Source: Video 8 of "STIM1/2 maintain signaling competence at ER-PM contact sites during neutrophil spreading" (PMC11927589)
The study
The authors use primary bone marrow neutrophils from mice with or without Stim1 and Stim2 in myeloid cells, and record calcium signals, cell shape, membrane contact sites and actin as the cells meet a solid substrate. They test what Stim proteins do in this process.

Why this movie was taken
It is the wild-type (Cebpa+/+;Stim1fl/fl;Stim2fl/fl, no Cre) recording; a Stim1/2-deficient movie is its counterpart. Cells are labelled with the plasma membrane dye CellMask Deep Red, shown in grey, and added to poly-L-lysine-coated glass in 2 mM calcium saline. TIRF microscopy (100×) lights only membrane very close to the glass. A few cells were plated first to find the focal plane, then the bulk of the suspension was added. Single panel, one frame every 30 s, printed clock 00:00 to 18:00 (min:s). Scale bar 10 µm. The paper does not explain the white arrowheads.

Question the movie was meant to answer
What happens to the membrane area near the glass when wild-type neutrophils meet the coated surface, and over what time?

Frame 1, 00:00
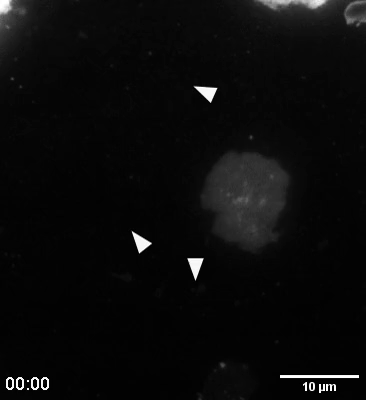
The wild-type neutrophils are about to be tested on how much plasma membrane they press against a surface after touching it. A resting neutrophil in suspension is a sphere, in mouse roughly 7-8 µm across, with spare membrane stored in folds and microvilli. Poly-L-lysine is positively charged and holds the negatively charged cell surface without needing a specific integrin ligand. In neutrophils generally, spreading then draws on actin-driven protrusion, unfolding of stored membrane and calcium signals. STIM1 and STIM2 sit in the ER membrane, sense falling ER calcium and open Orai channels at ER-plasma membrane contacts. Both are present here, so this recording sets the normal behaviour for the Stim-deficient counterpart.

At time zero most of the glass is bare, including where the arrowheads point, so those sites probably mark cells that will land later. One neutrophil is already flattened, with a CellMask-labelled footprint about 11 by 13 µm, wider than a suspended cell, and an irregular edge. It is probably one of the few plated early to find focus, so its spreading began before the clock. Brighter puncta within the footprint could be membrane folds, tighter contacts or internalised dye. Other cells are cut off at the field's edges.

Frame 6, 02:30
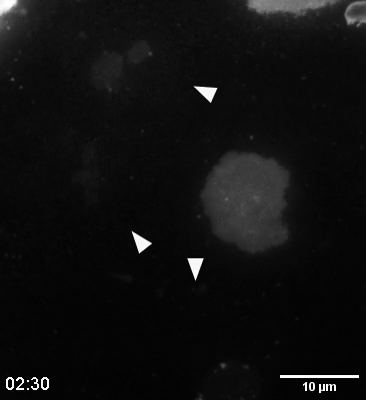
The first newly added neutrophils are reaching the glass. Beyond the top arrowhead, haze appears at 02:00, and by 02:30 it has become two faint CellMask footprints, about 4 by 5 µm and 3 µm across. Both are narrower than a suspended cell, as expected when only the underside has touched down. Their centres are only about 5 µm apart, so they could be two feet of one cell rather than two cells. At this speed, electrostatic capture by poly-L-lysine probably dominates. A more diffuse patch farther from the flattened cell is probably another neutrophil hovering or barely touching.

The flattened neutrophil fills the notch in its margin and extends a small lobe, but its overall span barely changes: it is remodelling its edge near full spread, probably by local actin protrusion. Its central puncta are fewer, consistent with folds flattening, although the blank look at 01:30 is probably lost focus. The cell at the top edge widens its visible footprint, so it is still spreading.

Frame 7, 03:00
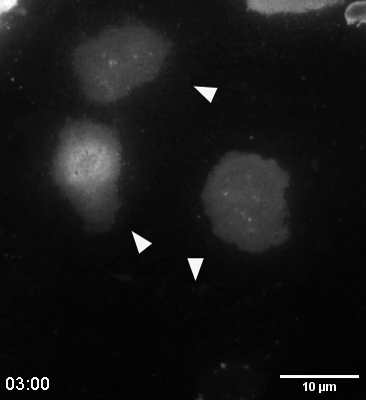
Two neutrophils have gone from touching the glass to spreading over it within 30 s. The two small feet near the top arrowhead have become one continuous CellMask footprint, about 12 by 10 µm and roughly four times their combined area. No boundary runs between them, supporting one cell landing on two points. The footprint now exceeds the cross-section of a suspended cell, so the cell has flattened, probably by adhesion zippering outward, helped by actin protrusion and unfolding of stored membrane.

Below it, the hovering patch has become a footprint about 9 by 15 µm, with a bright round body and a dimmer extension toward the second arrowhead. The speckled body could be still-folded membrane or heavier dye loading, and its soft edge suggests incomplete contact. A second overlapping cell is possible.

The early-plated cell keeps its outline, but its puncta are back, weakening my earlier reading that folds had flattened. The third arrowhead's site remains bare.

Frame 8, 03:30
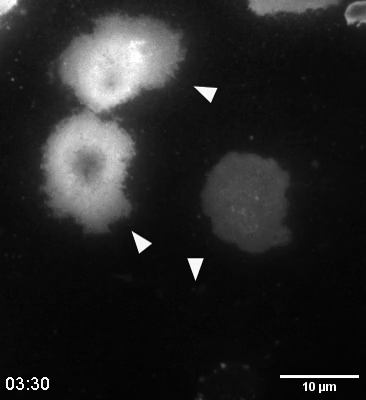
Both newly landed neutrophils are now bringing much more membrane close to the glass, in area and in signal. The lower cell widens from about 9 to 12 µm, absorbing its dim extension into one broad footprint. The upper one grows to about 16 by 12 µm. Their soft margins become sharp and finely toothed, consistent with active, actin-driven protrusion sealing the rim down. CellMask brightens strongly in both but not in the early-plated cell, so illumination alone does not explain it. Tighter apposition, or folded membrane gathering near the glass, could.

The lower cell's bright centre has become a dim core inside a bright ring. The rim is probably pressed down while the centre arches away, possibly over trapped fluid. Spreading leukocytes often form a peripheral actin ring, but actin is not visible here.

The upper footprint has a brighter rounded part beside a dimmer lobe, which reopens the possibility I discounted of two overlapping cells. The third arrowhead's site is still bare.

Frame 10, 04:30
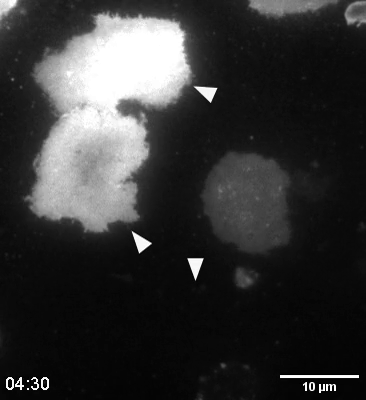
Both newly landed neutrophils are still spreading, but the outward advance is slowing while the membrane beneath them keeps settling onto the glass. The upper footprint widens from about 16 to 20 µm and the lower from 12 to 15 µm, mostly in the first 30 s. After that CellMask keeps rising in both, and the lower cell's dim core shrinks in contrast. Its arched centre is probably coming down, perhaps as trapped fluid drains; internal dye or folds gathering near the glass could also add signal.

Edges stay ragged and lobed, consistent with patchy protrusion. Where the cells meet, they abut along a narrow seam and leave a small bare pocket, so each probably limits the other's advance.

The upper cell's dimmer lobe is now its brightest part, but saturation there leaves the two-cell question open. The early-plated cell holds its span. Beside it, a new 3 µm foot has appeared, probably another neutrophil touching down, though about 6 µm from the third arrowhead's still-bare tip.

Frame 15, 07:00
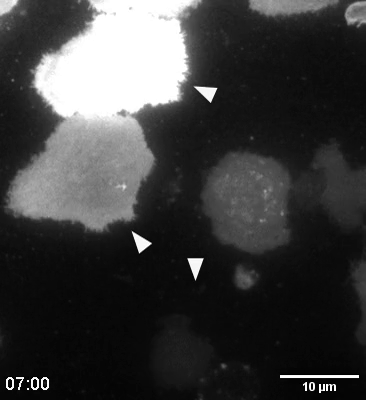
The lower of the two new neutrophils is now spreading mainly onto open glass, widening from about 15.5 to 19 µm, mostly by 06:00. It fills its side notch and advances away from its neighbour, while the upper cell closes most of the bare pocket and gains about 1 µm along their seam. A persistent bright spot near the closed notch could be membrane trapped there.

The lower footprint dims as its core evens out, consistent with folds flattening into thinner coverage, though dye loss or bleaching may contribute. The upper cell holds near 20 µm but still brightens. Membrane settling need not be the whole reason: the early-plated cell, whose outline barely changes, has brightened by nearly half since the start, mostly since the new cells arrived. CellMask carried in with the suspension, or released by heavily loaded cells, is probably entering cells already on the glass.

Another neutrophil abuts the upper cell from 06:00, and one at the field's edge spreads toward the early-plated cell. The third arrowhead's probable cell touches down as a patch about 3 µm across at 06:30 and covers about 8 by 10 µm by 07:00. By contrast, the 3 µm foot and a faint 5 µm footprint on the early-plated cell's flank, both present since 04:30, have not spread. Either may be a fragment, so touching the glass does not always lead to spreading.

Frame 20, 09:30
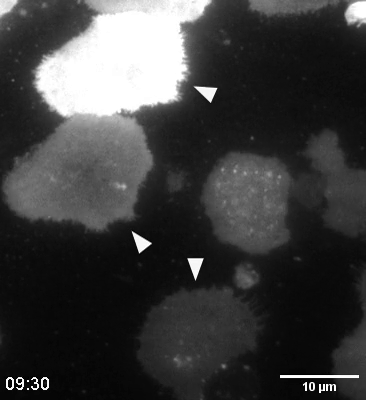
The third arrowhead's neutrophil repeats the fast spreading of the first two, confirming it as the marked cell, then trims back an overreaching edge. Its footprint widens from about 8 to 12 µm by 07:30 and about 17 µm by 08:00, some 90 s after its first visible contact. At 08:00 its front is a thin, dim sheet with gaps in it, reaching toward the 3 µm foot. By 08:30 the continuous sheet has withdrawn by nearly 2 µm, leaving fine spikes on the glass it had covered, so these are probably retraction fibres. The rest of the footprint holds and its margin rounds up. Its weaker CellMask suggests a lighter dye load, so area is a better comparison than intensity. The 3 µm foot stays separate, favouring a fragment.

The two earlier arrivals have reached a plateau. The lower cell only fills in its side edge while its signal falls, and from 08:30 its centre becomes clearly dimmer than its rim again. The centre may be lifting or losing folds; bleaching alone would not readily create that pattern. The upper cell holds its span, and patches drop below saturation, so its brightening has probably peaked. The early-plated cell only rearranges its puncta.

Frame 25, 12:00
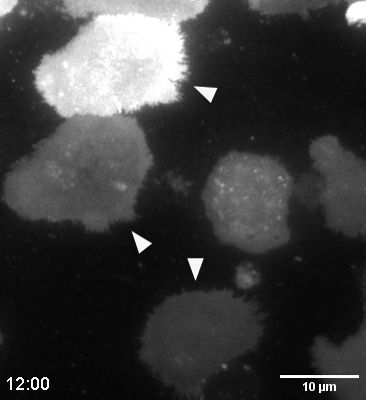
The marked neutrophils are holding their spread area while the membrane beneath them reorganises. The upper cell stays about 19 to 20 µm wide, but its CellMask signal falls below saturation, first in a central zone, while the rim nearest its arrowhead stays saturated. The lower cell keeps its dim centre too, though the contrast with its rim has been easing since about 10:00. Lifting or fold loss at the centre could explain this shared pattern. Bleaching common to the whole field is a poor explanation for the fading, because the early-plated cell brightens by about a tenth over the same interval. Dye leaving the most heavily loaded cells could contribute. No seam shows in the now-readable part of the upper footprint, which favours one cell without settling it; its area, about twice the early-plated cell's, keeps two cells possible.

Bright puncta emerge in the upper cell and small clusters in the lower one, probably folds or internalised dye near the glass; falling background could also unmask them. The third neutrophil keeps its outline but loses most of its puncta, so this remodelling differs between cells.

Spreading continues elsewhere: a neutrophil at the field's edge pushes a lobe about 2.5 µm onto bare glass, mostly after 11:00, and the upper cell's neighbour begins to advance along its flank. The plateau thus probably reflects each cell's own timing, not a loss of surface adhesiveness.

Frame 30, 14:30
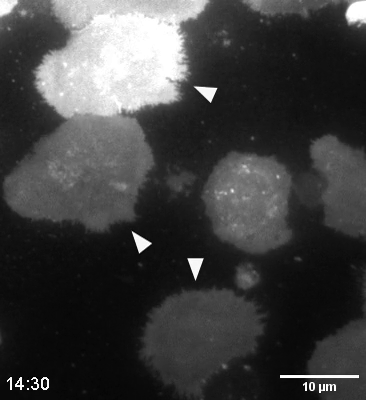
The three marked neutrophils have settled near their maximum contact area and are now redistributing the membrane inside it. Their outlines hold within about 0.5 µm, but the dim centres seen at 12:00 partly reverse. The lower cell's core rises by about a quarter while much of its periphery barely changes, so core and rim become nearly equal. A broad CellMask patch in the upper cell's middle brightens again from about 13:30 while its flank stays dimmer. The early-plated cell gains slightly too, so dye uptake probably adds a general increase, but uptake alone would not favour the centres. Folds or membrane have probably moved back toward the glass there, or labelled vesicles have gathered under the cell body; slight focus drift could contribute.

The early-plated cell reshuffles its puncta, whereas those at the upper cell's edge stay put, perhaps as lasting folds or adherent vesicles.

Less fully spread neighbours still advance. The neutrophil at the lower field edge closes its notch mostly by 13:00. The upper cell's neighbour extends its lobe nearly 2 µm along the flank between 12:00 and 14:30, consistent with local protrusion into free space.

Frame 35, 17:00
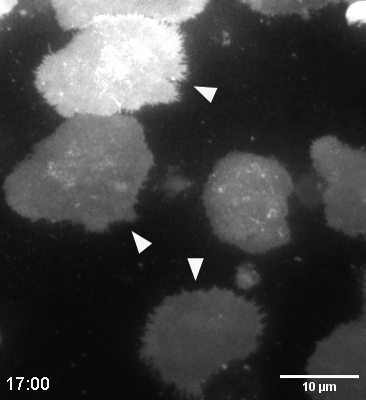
The three marked neutrophils have stopped gaining contact area and are still rearranging membrane inside stable footprints. Their outlines stay in place, while the upper cell's CellMask pattern reverses from that at 12:00: its arrowhead-side rim drops below saturation and a patch in its middle is now brightest. A permanently arched centre therefore no longer fits; folds, vesicles or membrane gathered under the cell body are more likely. The rim fades while the early-plated cell keeps brightening slightly, so a uniform loss of signal does not explain it.

A bright streak from that patch to the lower margin persists, probably a fold. The newly readable rim shows no continuous seam, though a hidden boundary cannot be excluded. From 16:00 this cell extends a thin thread from its flank, about 1.5 µm long by 17:00, probably a filopodium.

The lower cell has reversed its pattern as well: its core, dimmer than the rim at 12:00, is now about 15% brighter, and clusters of puncta become more distinct across it. Folds or labelled internal vesicles near the glass would fit. The early-plated cell reshuffles its puncta and slightly indents one side, whereas the third cell stays nearly smooth: a stable area does not impose one membrane texture.

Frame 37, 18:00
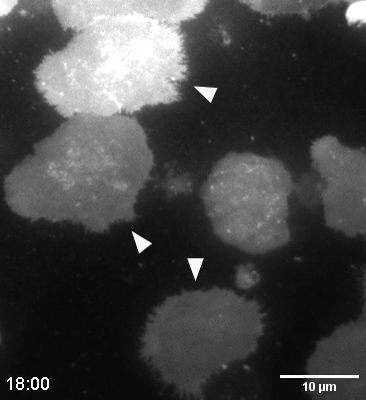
The wild-type neutrophils end the recording holding the contact area they gained early, while still rearranging the membrane inside it. The three marked footprints keep their outlines for this last minute. The upper cell's central CellMask-bright patch keeps its extent while the rim nearest the arrowhead remains dimmer, and new bright clusters appear in its opposite flank by 18:00. Folds or labelled vesicles near the glass would explain the clusters, although slight focus drift could contribute. Its side thread shortens to a stub, as a retracting filopodium would. The lower cell keeps its clusters over a core brighter than its rim, and the third stays smooth. The early-plated cell rounds out its indented side and scatters its brightest puncta, so its cortex is still active.

Overall, the marked cells gained most of their area within one to two minutes of visible contact, followed by slower edge filling and a lasting plateau. Whether Stim proteins set that speed or area requires the Stim-deficient counterpart.

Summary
Wild-type neutrophils landing on poly-L-lysine flattened from small contacts into broad footprints. The charged surface probably captures the membrane, while actin-driven protrusion and unfolding of stored membrane probably extend it; neither calcium nor actin was imaged. The first two marked cells touched down around 02:00-03:00 and were broad by 03:30. One showed a dim core inside a bright ring, as if its rim sealed before its centre. Both slowed by 04:30, and the lower one filled open glass until about 06:00-07:00. The third cell, about 3 µm across at 06:30, reached nearly its full span by 08:00, then withdrew a thin front by nearly 2 µm, leaving fine spikes. All three then kept nearly constant outlines to 18:00, with the upper and lower about 19-20 µm across. Inside them CellMask kept redistributing: the lower cell's core went from about 20% dimmer than its rim at 09:30 to about 20% brighter at 18:00. The early-plated cell held about 11 by 13 µm but roughly doubled in brightness, so dye probably entered cells already on the glass; brightness is not a direct measure of membrane contact.

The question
Membrane area near the glass rises steeply on contact, then plateaus. Each marked cell gained most of its area within about one to two minutes of visible contact, followed by a few minutes of edge filling in the first pair. This fits the roughly 100 s reported for neutrophil spreading (PMC5575107). The bare sites at 00:00, broad footprints at 03:30, larger ones at 07:00 and stable outlines at 14:30 and 18:00 show this; 06:30-08:00 repeats it in the third cell. Final areas are about 215 µm² for the lower cell, about 240 µm² for the upper footprint and at least 155 µm² for the third, which is cut by the field edge. The movie answers the question clearly for direction and approximate timing, but only partly for rates: sampling is every 30 s, few cells are complete, the upper footprint could be two cells, and saturation and dye uptake limit intensity. It cannot test Stim dependence alone. In the Stim-deficient counterpart, the three marked footprints end at roughly 70-100 µm² and keep growing for several minutes or more, which suggests slower, smaller spreading, but that is one field of each genotype.

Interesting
1. Membrane reserve. The lower footprint, about 215 µm², slightly exceeds the whole surface of a smooth 8 µm sphere, before counting its upper membrane, so the cell needs at least about twice that smooth area. Published estimates put 85-150% extra membrane in neutrophil surface folds (PMC6471475, PMC5575107), about enough without new membrane, and granule exocytosis is argued to be a poor source (PMC6471475). Moderately sure; cell volume here is unknown. Test with 3D membrane imaging, capacitance and blocked exocytosis.

2. Boundaries without obvious overlap. The first two cells meet along a stable seam, and the third cell's lower edge curves around a faint, punctate patch present since 00:00. Neighbours or deposited membrane may block adhesion or protrusion. Sure of the shapes, unsure of the cause. Test with two-colour cells and pre-deposited membrane.

3. Different membrane textures at stable area. The third cell stays nearly smooth and spiky-edged, while the lower cell becomes clustered and the early-plated cell reshuffles puncta. This could reflect time since landing, activation or dye uptake. Low confidence in the cause. Test with synchronised landing, an endocytic marker and actin imaging.

